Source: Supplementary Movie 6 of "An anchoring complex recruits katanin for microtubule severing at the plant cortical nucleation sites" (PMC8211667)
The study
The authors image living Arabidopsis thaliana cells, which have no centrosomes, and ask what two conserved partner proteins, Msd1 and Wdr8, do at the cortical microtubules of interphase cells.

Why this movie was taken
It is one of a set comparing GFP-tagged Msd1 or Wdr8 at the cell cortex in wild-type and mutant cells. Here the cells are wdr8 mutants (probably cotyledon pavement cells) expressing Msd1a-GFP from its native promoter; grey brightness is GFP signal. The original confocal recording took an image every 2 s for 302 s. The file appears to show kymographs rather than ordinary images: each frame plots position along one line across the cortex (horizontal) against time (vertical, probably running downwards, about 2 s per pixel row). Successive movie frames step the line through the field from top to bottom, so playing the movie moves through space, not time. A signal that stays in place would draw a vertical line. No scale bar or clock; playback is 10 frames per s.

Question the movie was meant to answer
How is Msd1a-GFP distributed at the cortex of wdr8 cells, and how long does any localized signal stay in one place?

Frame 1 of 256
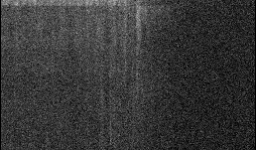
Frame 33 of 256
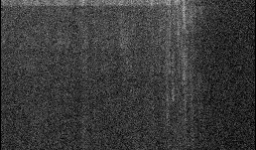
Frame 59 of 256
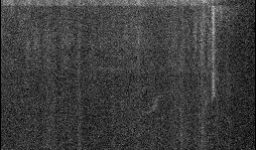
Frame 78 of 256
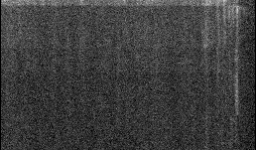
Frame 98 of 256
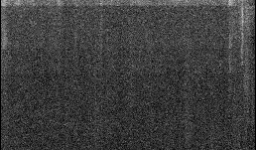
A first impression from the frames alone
The opening seconds may be the only view of the interior cortex in focus, and it looks granular. Seen: for about 10-12 s the whole cell is brighter. This strip is uneven along the cell, with small brighter bits well inside the margin on several lines (for example near frames 73, 88, 158, 190 and 197). Most vanish when the cell abruptly dims; a few continue briefly. At the same moment the outline widens. Inference: the focal plane first lay nearer the outer surface, then sank. If so, the near-absence of lasting interior Msd1a-GFP puncta in wdr8 may partly reflect a plane below the interior cortex for the remaining ~290 s. The main reading of the movie depends on this. The granularity may also be photon noise on a brighter background, or autofluorescence that bleaches quickly.

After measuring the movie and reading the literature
Grainy opening seconds are a focus jump
In one recording of one mutant plant cell, the bright grainy first ten to twelve seconds are real and end with a focus jump, but the focus later drifts nearly back, the grain is just as strong in normal cells, and no hidden bright Msd1 spots were found in those seconds.

What could not be tested comes first. There is no untagged plant, membrane marker or z-stack, and the microtubule channel of this cell is available only as an average. What the grain is, and its exact depth, stay open. Each genotype is one movie.

Msd1 and Wdr8 mark sites where new microtubules form at the plant cell cortex. The paper reports that Msd1a-GFP spots are lost from those sites in wdr8 mutants (69 events, 3 cells). The first reader asked whether this recording was in focus on the interior cortex only at the start.

The observation is confirmed. The first five or six images are brighter and grainy, and the grain is not noise: consecutive images correlate at 0.547 inside the cell and 0.014 outside. At 10-12 s brightness falls and the outline widens by 16 pixels, about 2.3 micrometres, per side. Two smaller steps follow near 96 and 146 s. In all three the edge moves outward as the cell dims, and between them it drifts back. A focus change explains this; bleaching cannot. None of the three comparable movies shows such an opening step. This part of the interpretation is supported.

The stronger part is not. By about 84-92 s the edge is within two pixels of its opening position, and grain contrast relative to brightness is no lower than at the start. The paper's 302-s average of this cell shows sharp microtubules across the interior, although an average cannot say when. Nor is the grain a sign of missed spots peculiar to wdr8: its opening contrast is 0.063, against 0.054 to 0.066 in the controls. The opening seconds contain no peak above 6 SD, while wild type has six. Spots at 0.6 of background would have been found, but dim ones at 0.3 mostly would not.

Some results cut the other way. The opening contrast matches wild type at a plane where its spots are sharp, and the edge is 6-16 pixels wider for parts of the recording, so some interior views probably were too deep. A few interior peaks above 6 SD do occur later in wdr8. Wild-type grain appears in the same images as sharp spots, so I cannot place the grain outside the microtubules, as I first did. The opening pattern fades over minutes and is not strictly fixed.

One practical consequence: interior lines in these kymographs end at the focus steps more often than chance (88 of 276, expected 35), so lifetimes read from this movie are unreliable, though dimming alone may contribute. The paper's Methods mention sealing and lateral drift correction, not axial correction. Its conclusion rests on other data too and is not overturned. This is a focus artefact of low biological novelty.

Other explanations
1. Photon noise (<2%): r = 0.547 inside against 0.014 outside.
2. Fast bleaching or autofluorescence without focus change (<5%). For: controls also dim early. Against: their dimming is smooth and smaller; here the edge moves 16 px and returns.
3. Reader's version, that the cortex was in focus only in the opening, so real puncta were missed later (about 12%, raised from my first 7%). For: opening contrast 0.063 matches WT at its cortical plane, 0.058; the edge is 6-16 px wider than in the opening for parts of the recording; rows 6-16 show cytoplasm-like bodies. Against: edge within about 1.5 px at row 42 and 3-4 px at rows 66-70 and 140-148; relative grain contrast recovers; Supp. Fig. 3a shows sharp interior microtubules in the 302-s average, though an average cannot time them and is another channel; no WT-like puncta in the opening itself.
4. Grain is autofluorescent outer wall (undecided). PMC7288016 says epidermal walls can be highly fluorescent, but puts the Arabidopsis cuticle at only 20-50 nm. No untagged control.
5. Grain is GFP-fusion background at membrane or cortex (undecided). For: seen with puncta in WT. Against: also in Wdr8-GFP with and without Msd1 (n = 1 movie each), although those interiors contain larger cytoplasmic structure, so their contrast is not purely grain (autocorrelation is broader).
6. Compression: later rows share coding blocks (outside lag-1 r up to 0.47), which inflates odd/even contrast in late windows of; lag-3 values are little affected outside (at most 0.026 in the windows measured).

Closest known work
Nearest: PMC8211667 (source, opened): same recording and its average. What is left as new is only a quality note: three focus steps, and grain that is equally strong in controls.
PMC7288016 (opened): autofluorescence in plants can interfere with GFP and epidermal walls fluoresce; general, no comparable granular layer in the passages read.
PMC3219692 (opened): wall and illumination depth in Arabidopsis TIRF; related imaging limits, different method.
PMC10095862 (opened): review restating the Msd1-Wdr8 model; no focus or grain in passages read.
PMC8997944: search opening only (SSX2IP-WDR8 in vertebrates).
Seven searches or fewer are not proof of absence.

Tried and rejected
- Photon noise, shared camera pattern, smooth bleaching: rejected.
- My claim of grains 'fixed in place for minutes' in all movies: narrowed. At row 60, margin persistence is above null in all four, barely in Wdr8 WT (0.11 against 0.07); at row 140 only in the two Msd1a movies.
- My claim that the opening pattern 'simply declines' over rows 6-42 in every control: nearly so; Msd1a WT is flat from rows 25 to 30 (0.347, 0.348). In wdr8 it rises from 0.213 to 0.280.
- My claim that margin lines end at focus steps: rejected; only interior lines do.
- Grain density and location outside the microtubules: withdrawn.
- Bright bodies in rows 6-16 (6 peaks above 6 SD): look irregular, not tracked, so not identified.
- The outline-area measure is noisy in Msd1a WT, and the area in Wdr8 msd1a msd1b dips near row 115, so slower focus changes in controls are not excluded.

